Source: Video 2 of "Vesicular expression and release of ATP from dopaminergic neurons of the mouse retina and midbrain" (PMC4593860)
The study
The authors ask which cells in the mouse retina and brain carry VNUT, a transporter that loads ATP into vesicles, and whether such cells release ATP. For live tests they dissociate retinal cells from adult C57BL/6J mice.

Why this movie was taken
It is one of a set comparing cells given plain saline, high-potassium saline, or high-potassium saline with cadmium. Here a depolarizing 55 mM potassium saline is added, at 13 s according to the caption. Green is quinacrine, a fluorescent marker for ATP-containing vesicles; red is VNUT antibody labelling. Single panel, confocal, 63x objective, 37°C. Scale bar 7.5 µm. 96 frames; the printed clock runs from 0 to 36.8 s, whereas the caption says 25 s, so the match of file to caption and the exact moment of addition are not certain. Adding liquid can shift focus slightly.

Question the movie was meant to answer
Does the quinacrine signal near the cell membrane change after high-potassium saline is added, and if so, when and where?

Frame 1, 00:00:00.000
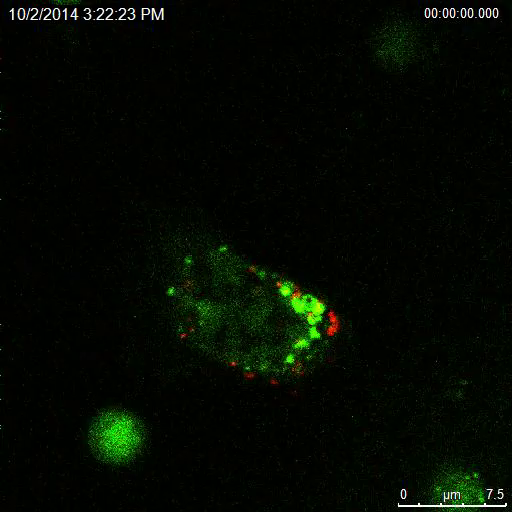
This dissociated adult mouse retinal cell holds a reserve of quinacrine-loaded compartments and has not yet been challenged, since the clock reads zero and potassium is due at about 13 s. In vesicles of this kind, a V-ATPase pumps protons inward and VNUT uses the resulting voltage to load ATP. Quinacrine, a weak base that binds ATP, collects there, though it also enters lysosomes and other acidic organelles. Raising external potassium to 55 mM should depolarize the membrane to roughly −25 mV and open any voltage-gated calcium channels; calcium entry could then drive vesicles to fuse and lose quinacrine with their ATP. Cadmium, used in a companion condition, tests that calcium step.

The store is polarized: bright quinacrine puncta crowd into a crescent at one end of the roughly 12 µm cell, with only a few at the opposite margin and dim, diffuse dye across the interior, which probably includes the nucleus. VNUT lies mostly along the periphery, with a strong patch just outside the crescent and only limited overlap, so not every quinacrine-filled compartment is shown to carry VNUT. Smaller rounded neighbours, possibly photoreceptor somata, hold mainly diffuse dye. Release can be judged only from later loss of these membrane-near puncta.

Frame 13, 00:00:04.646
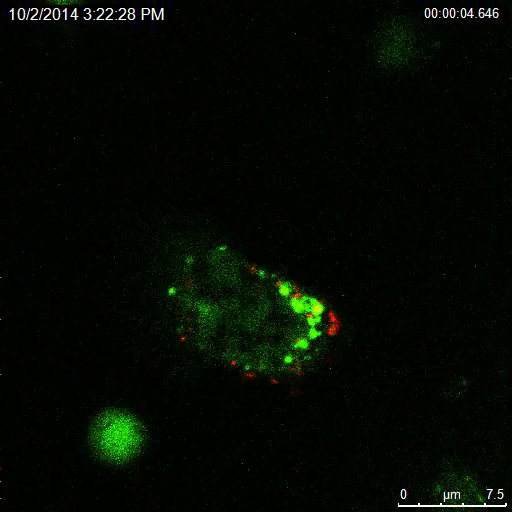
The cell is keeping its quinacrine-loaded store essentially intact, as expected for an unstimulated cell if potassium arrives near 13 s. Each main punctum of the crescent stays in place over these 4.6 s and none disappears. The compartments therefore appear to hold their proton gradient and cargo, with no sign of spontaneous mass release, although the largest ones saturate the detector, so a partial loss of dye could go unseen. Their near-immobility suggests they are tethered or crowded within the cytoplasm at that pole, although a few seconds cannot distinguish docking at the membrane from simple confinement.

The three small puncta at the opposite margin also persist. One dims in the first second and then fluctuates by about a fifth, as noise or slight movement through the optical section would produce; nothing here looks like a fusion event. Other signals do decline: the VNUT patch outside the crescent loses about a sixth of its intensity, and the cell at the edge of the field loses roughly half its quinacrine signal. Slow bleaching or a creeping focal plane is therefore already under way before the captioned stimulus, so release would need a larger, sustained loss that the neighbours do not share.

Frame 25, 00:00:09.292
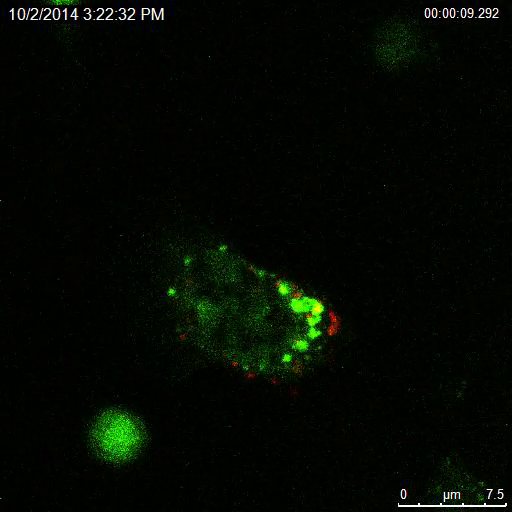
The cell is still holding its quinacrine-loaded store, with the clock short of the captioned potassium addition at 13 s. Every major punctum of the polar crescent persists in nearly the same place, so the compartments show no visible loss of dye and presumably keep their acidity and cargo. Within the crescent, the small dark gap between the largest puncta closes, probably because crowded vesicles shift by a fraction of a micrometre or tilt through the optical section; the cluster is not emptying.

At the opposite margin all three small puncta remain, and the one that had dimmed is back to its starting brightness or above by about 8 s. That reversal argues against fusion, since a released vesicle would not refill so quickly, and fits movement in depth. Peripheral VNUT, by contrast, keeps declining without moving: the patch outside the crescent and several spots along the flanks lose another sixth to a third of their signal. A steady fade of antibody label with quinacrine unchanged suggests bleaching, perhaps with slow focus drift, rather than removal of transporter from the membrane. The quinacrine store is thus a steadier baseline than VNUT for judging any later, sustained loss.

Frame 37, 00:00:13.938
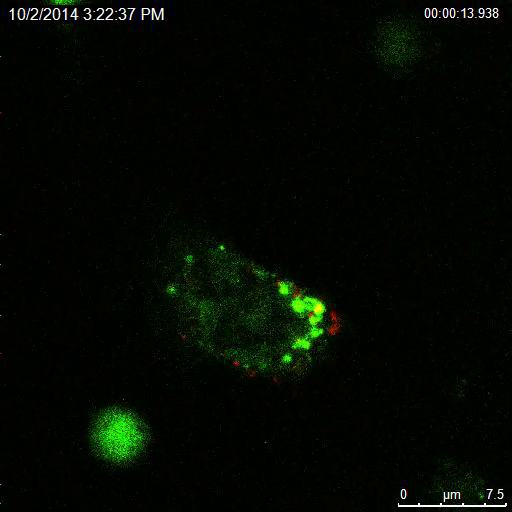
The cell still holds almost all of its quinacrine-loaded store as the clock passes the captioned 13 s addition. The large puncta of the polar crescent remain bright and arranged as before, so there is no mass emptying. If potassium has reached the membrane, depolarization and calcium-channel opening would take only milliseconds. Less than a second has passed, however, and mixing may delay the stimulus, while large acidic compartments in other secretory cells often fuse over seconds. An intact store therefore does not yet rule release in or out.

At the opposite margin only the outermost small punctum weakens, by about a quarter to a third and mostly between 12.4 and 13.2 s; it becomes more diffuse rather than vanishing, while its two neighbours keep their brightness. Because this dimming starts at or just before the captioned addition, it is weak evidence for a response. Partial dye loss is possible, but peripheral VNUT continues its slow decline, the rounded neighbour brightens slightly and shifts by about 0.1 µm, so a small tilt or focus change, perhaps from the approaching fluid, is at least as likely. Continued dimming without recovery would strengthen the case for release.

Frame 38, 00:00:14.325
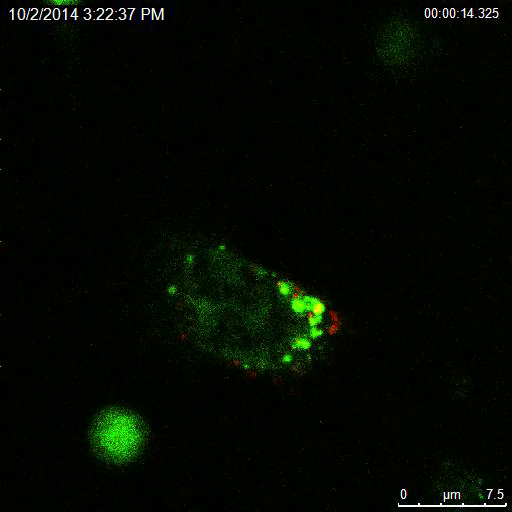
The cell has not visibly released its store in the 0.4 s since the last frame. Every large quinacrine-loaded compartment of the polar crescent stays bright and in place, so these organelles still appear to hold their proton gradient and cargo. If potassium has arrived, depolarization and calcium entry would already be under way, but whether the stimulus has reached this cell is unknown. The slower steps of vesicle priming and fusion may also still lie ahead.

At the opposite margin, the outermost small punctum is compact again, though its total dye is unchanged and still somewhat below its earlier level. The change of shape without a change of content points to slight movement through the optical section; the modest dimming could still be partial dye loss. Its neighbours persist. One VNUT spot on the flank that brightened in the last frame falls back by almost half to its previous level, as noise or slight movement would produce, rather than transporter trafficking.

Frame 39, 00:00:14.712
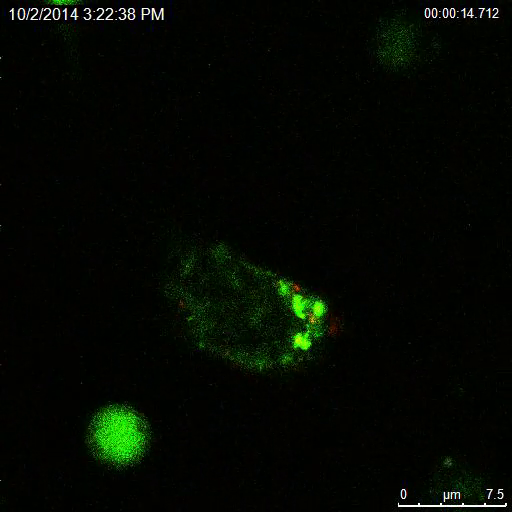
Much of the cell's punctate quinacrine signal changes at once within 0.4 s, the first abrupt change in the movie and about 1.5 s after the captioned addition. At the opposite margin the outermost punctum disappears, and the other two give way to broad, dim haze. In the polar crescent the outer chain breaks up: several compartments dim or vanish, while the largest ones stay bright with altered outlines and one inner compartment gains both quinacrine and VNUT.

Calcium-triggered fusion could empty membrane-near vesicles this fast, and in cerebellar granule neurons abrupt loss of quinacrine puncta has been read as fusion (PMC5744399). Here, however, the whole slice changes. The diffuse texture of the cell interior is replaced by a different pattern, the VNUT patch outside the crescent loses more than half its signal, flank VNUT spots vanish and a new one appears at the margin. The rounded neighbour grows by about a sixth in area and brightens by about a quarter, and a punctum appears in another cell. Fusion in this cell would cause none of these, so the optical section has clearly moved, probably as fluid arrives. Some release may be hidden within that step. Puncta returning to the same places would indicate focus; lasting loss once the original section is regained would support exocytosis.

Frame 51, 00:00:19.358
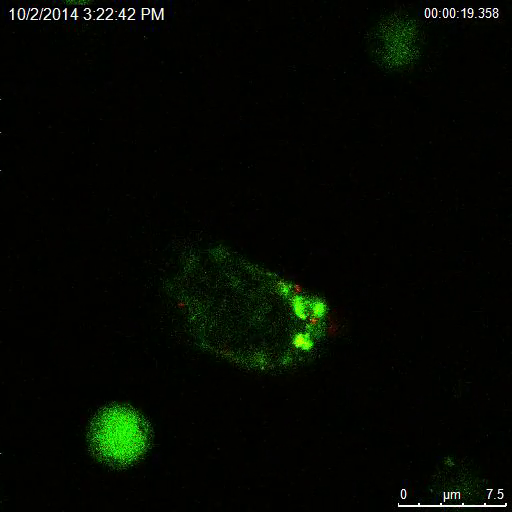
The cell shows further loss and partial recovery of quinacrine in the crescent, in step with movement of the optical section, while the puncta missing from the opposite margin do not return over 4.6 s. In the first second some signal comes back: the lowest small compartment of the crescent brightens by almost half within 0.4 s, too fast for an emptied vesicle to refill. At about 16.6 s a second abrupt step follows. The crescent dims again, the VNUT patch outside it fades, a VNUT spot sharpens at the opposite margin and the rounded neighbour widens by nearly a tenth, all in one frame. Part of this too has reversed by 19.4 s. Two large inner compartments stay bright throughout, so potassium has not broadly collapsed their acidity, as far as saturated signal can show.

If the marginal loss was exocytosis, a small membrane-near pool emptied in one burst, leaving compartments that were not primed, or lysosomes. Persistence does not prove this, however, because the section has not returned to where it was and is still moving in steps. The changes seen here are better explained by focus than by continuing release.

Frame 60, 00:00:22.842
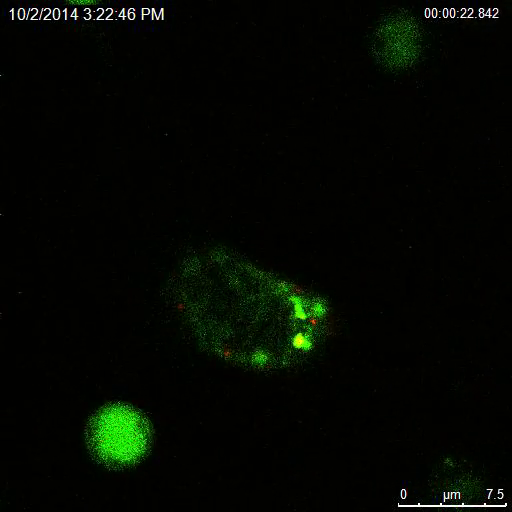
The cell now loses quinacrine signal from the outer part of its crescent. Over 3.5 s the small compartment nearest the flank fades into the cytoplasmic haze and the outermost large one dims and shrinks, while the two inner masses stay bright. Slow, asynchronous fusion of membrane-near vesicles under sustained depolarization could do this, as could partial dye leakage through brief fusion pores.

However, a quinacrine punctum on the flank facing the rounded neighbour grows brighter and more compact in the same seconds, and a VNUT spot beside it sharpens. A vesicle would hardly fill with dye this fast, so it has probably entered the optical section, by transport or by drift. Drift is supported by another small step at about 20.5 s, when the rounded neighbour widens by nearly a tenth and the crescent shifts together, and by further fading of the VNUT patch outside the crescent. The opposite-margin puncta remain absent, consistent with release, but these mixed gains and losses make focus change the stronger explanation for the new dimming.

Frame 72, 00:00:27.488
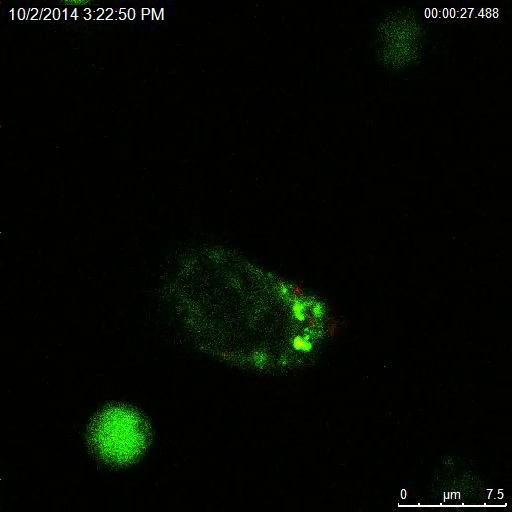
The cell loses and then regains a large part of its crescent, so this dimming was not release. The outermost large compartment fades to about half its brightness by 25.2 s, then returns to the same place over the next two seconds. The compartment nearest the flank, which had dissolved into haze, becomes compact again almost where it was, and small puncta sharpen between the two large masses. A fused vesicle would not reload with dye this quickly, so these compartments most likely left the optical section and came back.

VNUT fits this: the patch outside the crescent partly recovers, while the spots at the opposite margin and on the flank facing the rounded neighbour fade. That neighbour, broadest near 24–25 s, narrows again, so the drift is partly reversing. The quinacrine punctum on the flank dims after about 25 s, alongside its VNUT neighbour, which favours the same cause over fusion.

The opposite-margin puncta still do not return. This says little about release, because the original section has not been regained: the rounded neighbour is still clearly broader than before the first jolt and the diffuse pattern inside the cell remains different.

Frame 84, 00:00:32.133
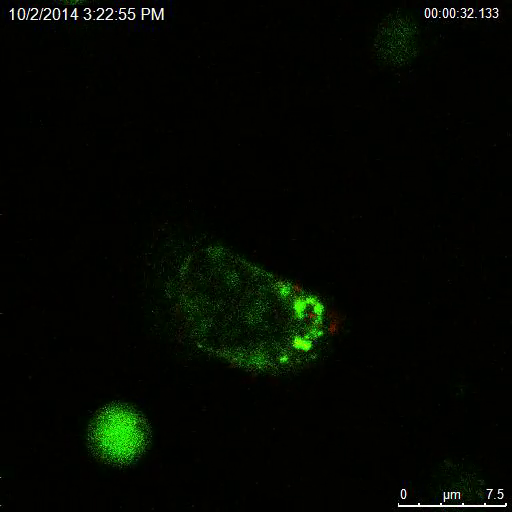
The cell retains its quinacrine-loaded store and shows no further release-like loss about 19 s after the captioned potassium addition. The polar crescent instead looks fuller: by about 28.3 s two large compartments are bridged by an arch of dye, later a ring about 2 µm across with VNUT in its gap. A small punctum sharpens over the same second at the flank end of the crescent and persists. It lies within about 0.3 µm of the crescent's endmost compartment, which dimmed at the 14.7 s jolt, and regains most of that compartment's former brightness. Refilling in place is unlikely, so this is probably the same vesicle returning to the optical section; its earlier disappearance was not release. The neighbouring flank punctum spreads into haze, and the VNUT patch outside the crescent strengthens, again mixed changes that fit movement in depth.

A brief jolt at 28.6–29.0 s distorts the rounded neighbour in two successive scans and smears the crescent in the second, but the compartments reappear at once. The opposite-margin puncta remain absent, though faint haze lies over two of their places. The rounded neighbour is narrowing but still broader than before the addition, and the interior resembles the slice seen just after the 14.7 s step more than the original one. Their absence is therefore weak evidence of exocytosis.

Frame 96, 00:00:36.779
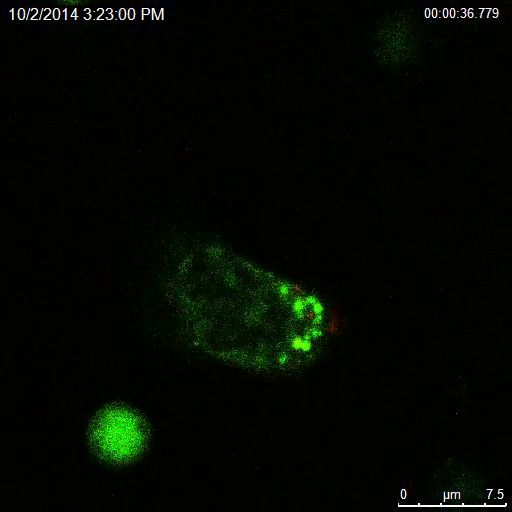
The cell ends the recording with its polar quinacrine store largely intact and no release under way, almost 24 s after the captioned potassium addition. The ring of compartments around the VNUT spot, the large mass beside it and the small flank puncta all hold their places, with only slight changes in outline. The rounded neighbour also stays still, so the optical section is probably steady, making this retention more informative than earlier mixed gains and losses. These compartments have kept their dye, and presumably their acidity, though saturation could hide a partial loss. They may be reserve vesicles or lysosomes: in cerebellar granule neurons, too, potassium does not empty every quinacrine-loaded vesicle, and many there carry a lysosomal marker (PMC5744399). The depolarization may also have been weak.

Diffuse dye along the flank facing the rounded neighbour thins by about a fifth while the neighbours hold steady and the cell's interior brightens slightly. Bleaching does not explain that, and diffuse dye is not a vesicle pool, so a small local movement is more likely. The opposite-margin puncta never return after their abrupt loss near 14.7 s, but neither does the original optical section: the interior pattern and the neighbour's width still differ from those before the addition. A lasting focus shift is enough to account for the loss; exocytosis is compatible but not demonstrated.

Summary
This dissociated retinal cell keeps a polarized store of acidic, quinacrine-loaded compartments. In such vesicles, a proton pump powers VNUT to load ATP, and depolarization could trigger calcium-dependent fusion. From 0 to 14.3 s the quinacrine store was essentially stable, with a bright crescent at one pole and three small puncta at the opposite margin; peripheral VNUT faded slowly throughout, probably by bleaching or drift. At 14.7 s, about 1.5 s after the captioned potassium addition, the three opposite-margin puncta were lost together and the outer crescent broke up, while its largest compartments stayed bright. In the same 0.4 s VNUT fell, the cell's interior pattern changed and a neighbouring cell became broader and brighter, so the optical section moved. Smaller steps followed at 16.6 and 20.5 s. The crescent dimmed most near 25 s, then recovered. By 36.8 s it again held compartments close to their starting places, in a ring around a VNUT spot, including one at the crescent's end that had dimmed at 14.7 s. Because vesicles should not refill that fast, much of the crescent's loss was movement through the section. Only the opposite-margin loss lasted, and the original section was never regained.

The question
Partly. Membrane-near quinacrine does change after the captioned addition: it drops abruptly between 14.3 and 14.7 s, at the opposite margin and in the outer crescent. The 14.3 and 14.7 s frames show this best. The marginal loss is still present at 27.5 and 36.8 s, whereas much of the crescent returns. The timing fits exocytosis of a small membrane-near pool, but a focus step at that same moment is directly visible and is enough to explain the loss. Its persistence adds little, since the section stayed displaced.

The companion recordings do not separate the two. In plain saline and in cadmium the bright puncta persist, but neither recording shows a lasting step of the section at the addition; cadmium has only a brief distortion. The other high-potassium recording also has such a step near 31.4 s: a neighbouring cell broadens at once, and many VNUT puncta vanish while most bright quinacrine puncta stay. The movie therefore shows when and where signal falls, but not that ATP was released or that calcium was needed. The uncertain addition time weakens the link further.

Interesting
The large polar compartments keep their dye for almost 24 s after the captioned addition, although saturation could hide partial loss. They could be a reserve pool or lysosomes; quinacrine marks LAMP1-positive lysosomes in cochlear marginal cells (PMC4750035). I am fairly sure of the retention, not of the identity. LysoTracker or LAMP1 labelling, then ionomycin, would test whether they are lysosomes and whether calcium can release them.

The strongest VNUT patch at the start lies just outside the crescent, with limited overlap. It could mark transporter at the plasma membrane after earlier fusion, or antibody stuck to the surface. The separation is clear in this plane; its meaning is a guess. A membrane dye, a VNUT-knockout control and three-dimensional imaging would help.

Faint haze remains near two of the lost marginal puncta at 36.8 s. This could be defocused vesicles, which would argue against release, or unrelated cytoplasmic dye. My confidence is low. Fast z-stacks, or total internal reflection imaging with a pH-sensitive vesicle reporter, could separate fusion from movement.

